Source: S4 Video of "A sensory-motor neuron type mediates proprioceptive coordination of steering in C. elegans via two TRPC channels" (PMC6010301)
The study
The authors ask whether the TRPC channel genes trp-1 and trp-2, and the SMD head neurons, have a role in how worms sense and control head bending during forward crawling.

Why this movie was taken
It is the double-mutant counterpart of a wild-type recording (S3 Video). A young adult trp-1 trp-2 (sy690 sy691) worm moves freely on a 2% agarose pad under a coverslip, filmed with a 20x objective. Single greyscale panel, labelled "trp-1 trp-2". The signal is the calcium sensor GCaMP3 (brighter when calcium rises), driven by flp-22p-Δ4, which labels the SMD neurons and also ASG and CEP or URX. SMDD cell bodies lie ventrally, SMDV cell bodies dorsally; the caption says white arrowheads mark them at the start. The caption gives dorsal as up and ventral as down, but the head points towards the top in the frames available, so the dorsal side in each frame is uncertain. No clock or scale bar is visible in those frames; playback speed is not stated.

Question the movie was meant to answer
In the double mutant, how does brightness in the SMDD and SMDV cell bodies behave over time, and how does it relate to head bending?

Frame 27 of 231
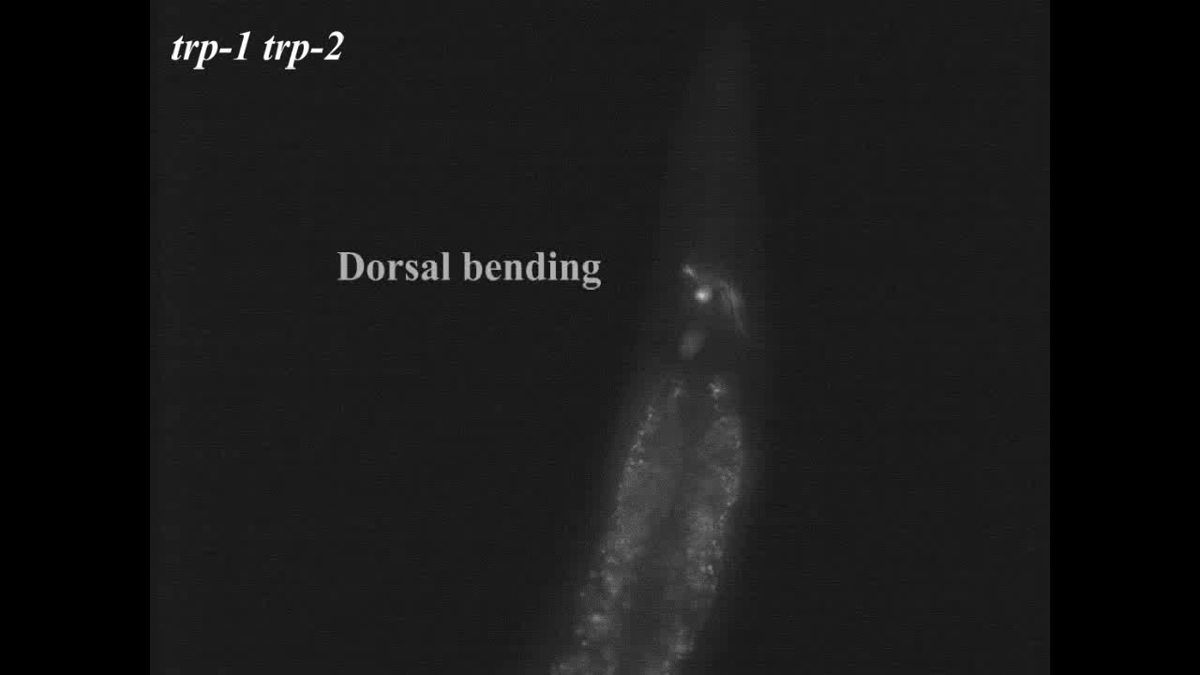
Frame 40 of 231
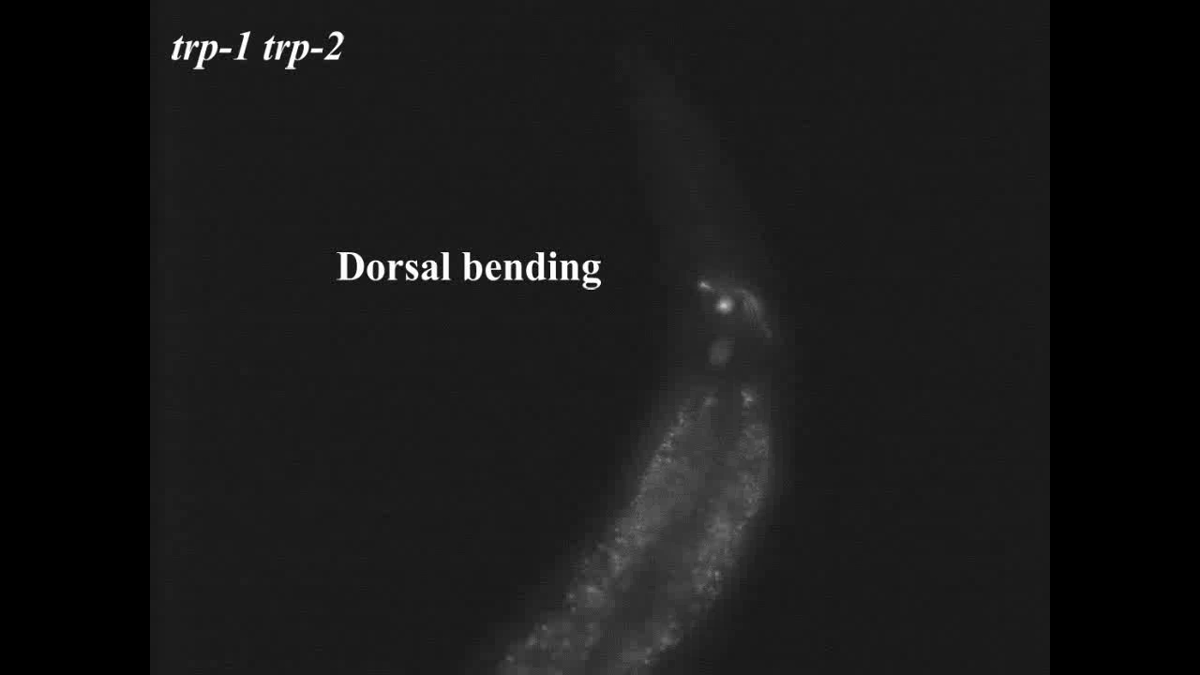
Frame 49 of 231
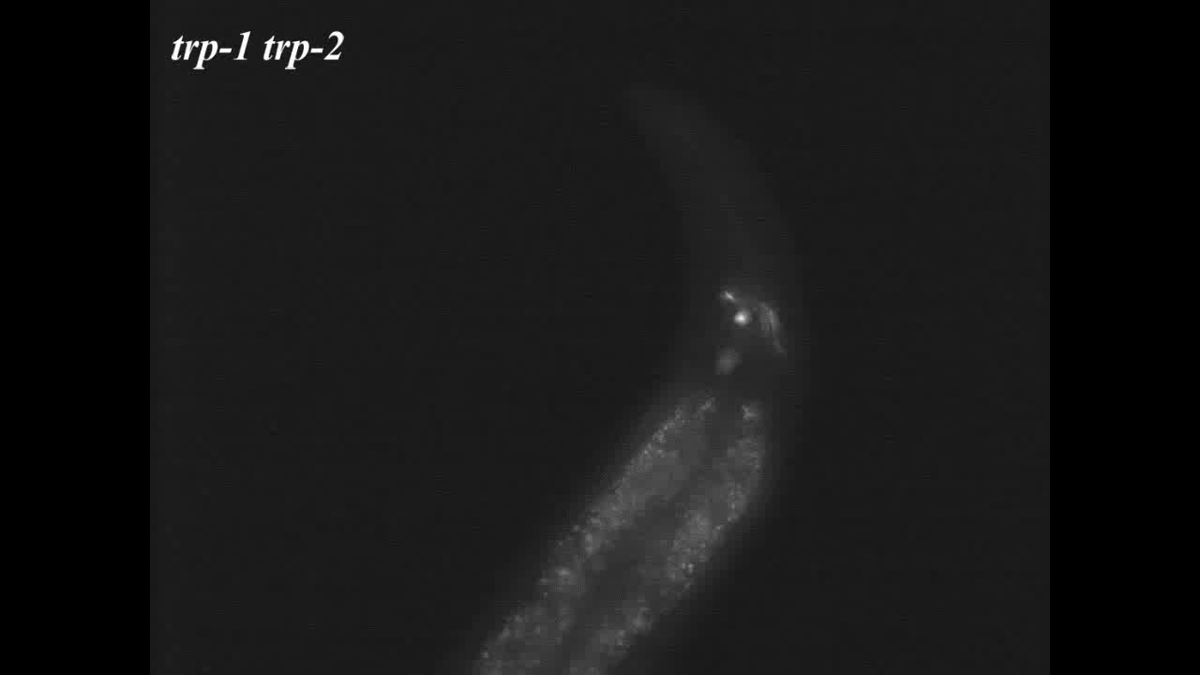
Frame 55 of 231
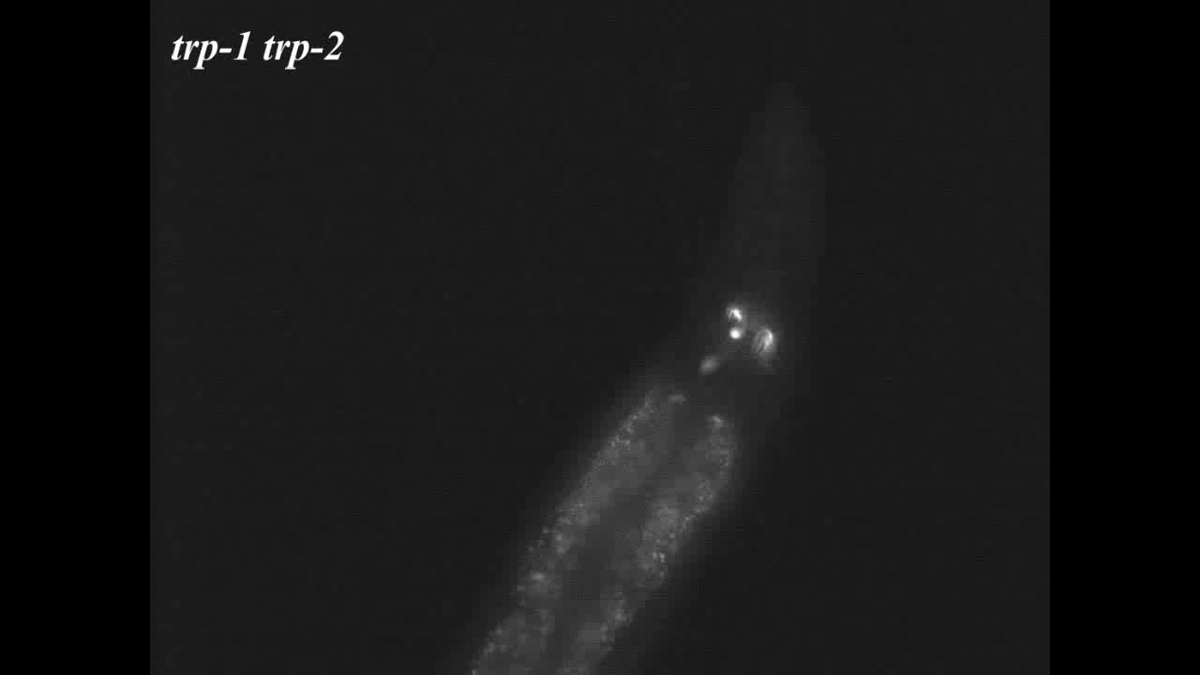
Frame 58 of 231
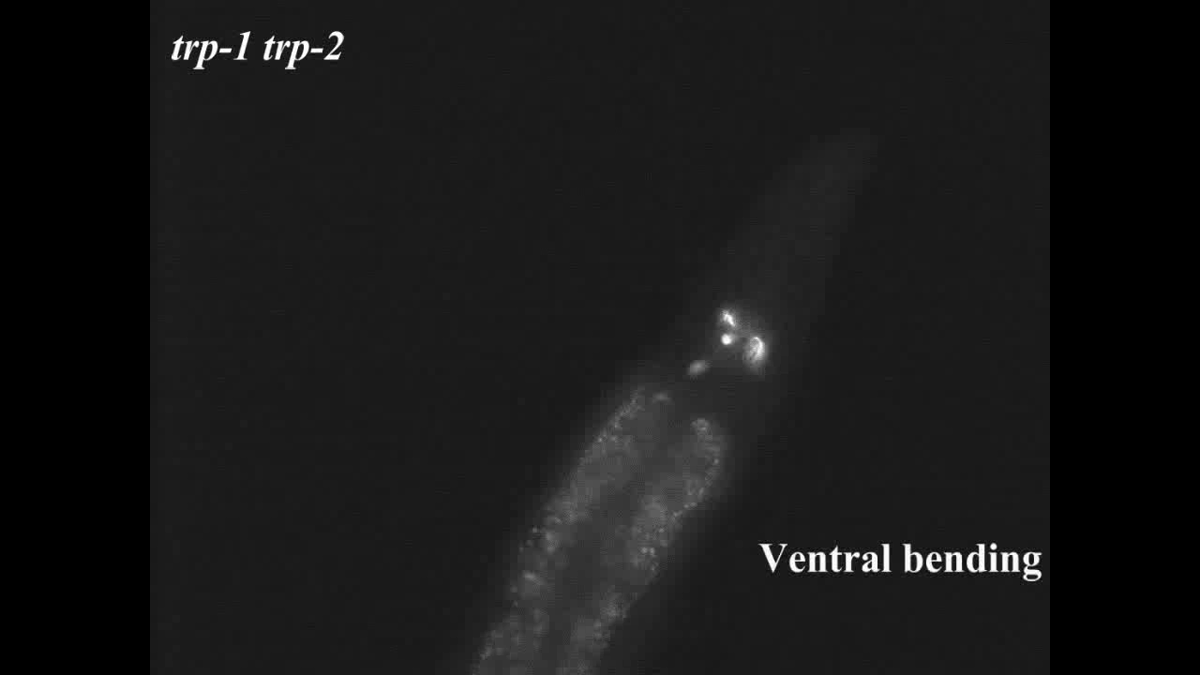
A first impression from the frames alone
No SMDD response in either dorsal bend, while SMDV keeps following bends. Seen: in both deep dorsal bends (about 40-53 and 150-163) no compact ventral soma lights up and the ventral streaks are at their dimmest. The SMDV soma is bright in both ventral bends and dim in both dorsal ones. Established: wild-type SMDD calcium should rise in dorsal bends. Inference: losing TRP-1 and TRP-2 disables the SMDD response much more than SMDV's, so the two SMD pairs may not use these channels equally. The weak point is that an SMDD soma is never clearly resolved.

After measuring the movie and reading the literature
Mutant worm's "SMDD cell" looks like nerve fibres
In one mutant worm the spot labelled SMDD stays dim in dorsal head bends and brightens in ventral bends, as the paper already reports, but it looks like a bundle of nerve fibres rather than a cell body, so this movie cannot show whether SMDD itself is silent, reversed or simply not visible.

SMD neurons are head motor neurons that may also sense bending. In normal worms SMDD is active in dorsal bends and SMDV in ventral bends. The first reader saw no SMDD response in two dorsal bends of a trp-1 trp-2 worm and inferred that losing the channels disables SMDD more than SMDV.

First, what cannot be tested: no red marker identifies the SMDD soma, and there is only one mutant movie.

The dimness is real in 2 of 2 dorsal bends. The structure under the SMDD label mostly reads 55-67, against 183 in ventral bends, and its flux falls too. But it is nearly as dim with the head straight, and it begins to rise at frames 50-53 while the head is still bent dorsally. SMDV likewise is no dimmer in dorsal bends (141) than straight (145). Both rise in ventral bends; neither dims specifically in dorsal ones. The one wild-type movie opened behaves oppositely (r between SMDV and SMDD soma = -0.69).

The source paper reports this. Fig 2 and S9 show SMDD reversed and SMDV unchanged, citing this movie, and the text says SMDD activity is not abolished but misregulated. The unequal role of the channels is the authors' own conclusion, and 'disabled' is contradicted by their account. The finding is not new.

What remains is a caveat about one worm. The labelled object is fibrous. Its brightness matches a thin dorsal process (r = 0.99; 0.88 for image-to-image changes) and leads the SMDV soma by one or two images. At the distance where the wild-type SMDD soma sits, the mutant is dimmer than its fibres in 57 of 57 images; the wild-type soma outshines its streak in 15 of 17 images when SMDV is dim. I infer, at about 70%, that this worm's trace is mainly neurite signal.

Several results go against that. In wild type the streak does not follow SMDV (r = -0.14). The wild-type soma also fails to outshine the streak in 4 of 4 images when SMDV is bright, so an inactive SMDD would look the same as an absent one. My first shape score failed on wild type. A soma hidden among the fibres would escape the ratio test. And trp-1 under a promoter that labels SMDD in nearly every worm scored restores the normal sign, which a misplaced region alone would not predict.

SMDD in this worm may therefore be reversed, silent or simply unseen. A red cytoplasmic marker with separate soma and neurite regions would settle it.

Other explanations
These overlap: the fibre reading does not decide what SMDD itself does.
1. SMDD truly reversed, as the paper says (about 45%). For: 10 mutant traces, cross-correlation and rescue. Against in this worm: no resolved soma; near-perfect covariance with the dorsal process.
2. SMDD silent, the first reader's reading (about 25%). For: tail region flat at 34 in dorsal and straight images. Against: the paper says 'not abolished but instead misregulated'; a missing soma is not a missing response.
3. SMDD soma out of focus or lacking the array (about 30%). For: single plane, no red reference, 95% SMDD expression (S7A). Against: the neighbouring fibres stay sharp.
4. Streaks belong to URX/CEP or ASG (about 10%): not testable without a marker.
5. Motion, focus or stretch makes the oscillation (<5%): flux changes 2.6-fold with little gut change, in both cycles.
6. Bleed-through from SMDV (<5%): the structure leads SMDV, and the correlation with the dorsal process survives local-contrast filtering.

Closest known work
PMC6010301 (opened; source) is nearest: same reversal and same SMDD-versus-SMDV asymmetry. What is left as new is a caveat only: in this one worm the region treated as SMDD soma looks like neurites.
PMC4854516 (opened at passages): SMD calcium correlated with head bending in normal animals; checks soma against neurite for RME, not SMD; no trp mutants in the passages.
PMC7014571 (opened at passages): SMDD and SMDV oscillate antagonistically even when immobilised; cites the source paper; no trp mutants in the passages.
PMC6325537 (opened at passages): local nerve-ring calcium compartments in RIA, driven by SMD; different neuron.
PMC8560089 (opened at passages): only cites SMDD as proprioceptive.
PMC6736843 (RIS compartmentalised calcium): abstract only.
None returned by eight searches was seen to re-test the reversal or separate SMD soma from neurite in these mutants.

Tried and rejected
Dimming by elongation: rejected, flux falls too. Bleaching: rejected, both ventral bends reach about 110k flux. Duplicate frames: only distinct images used. Blobness score as soma test: failed, scores wild-type soma as elongated; replaced by the soma/fibre ratio, which works in wild type only when SMDV is dim. Posterior-spot box drifts off its cell in strong bends; trace not used. One wild-type region misplaced at frame 290 and corrected; the wild-type tip at frame 173 is misplaced, so tip correlations are not used. Wild-type positions were hand-marked while the mutant tail region was automatic, and wild-type head angle was not measured.

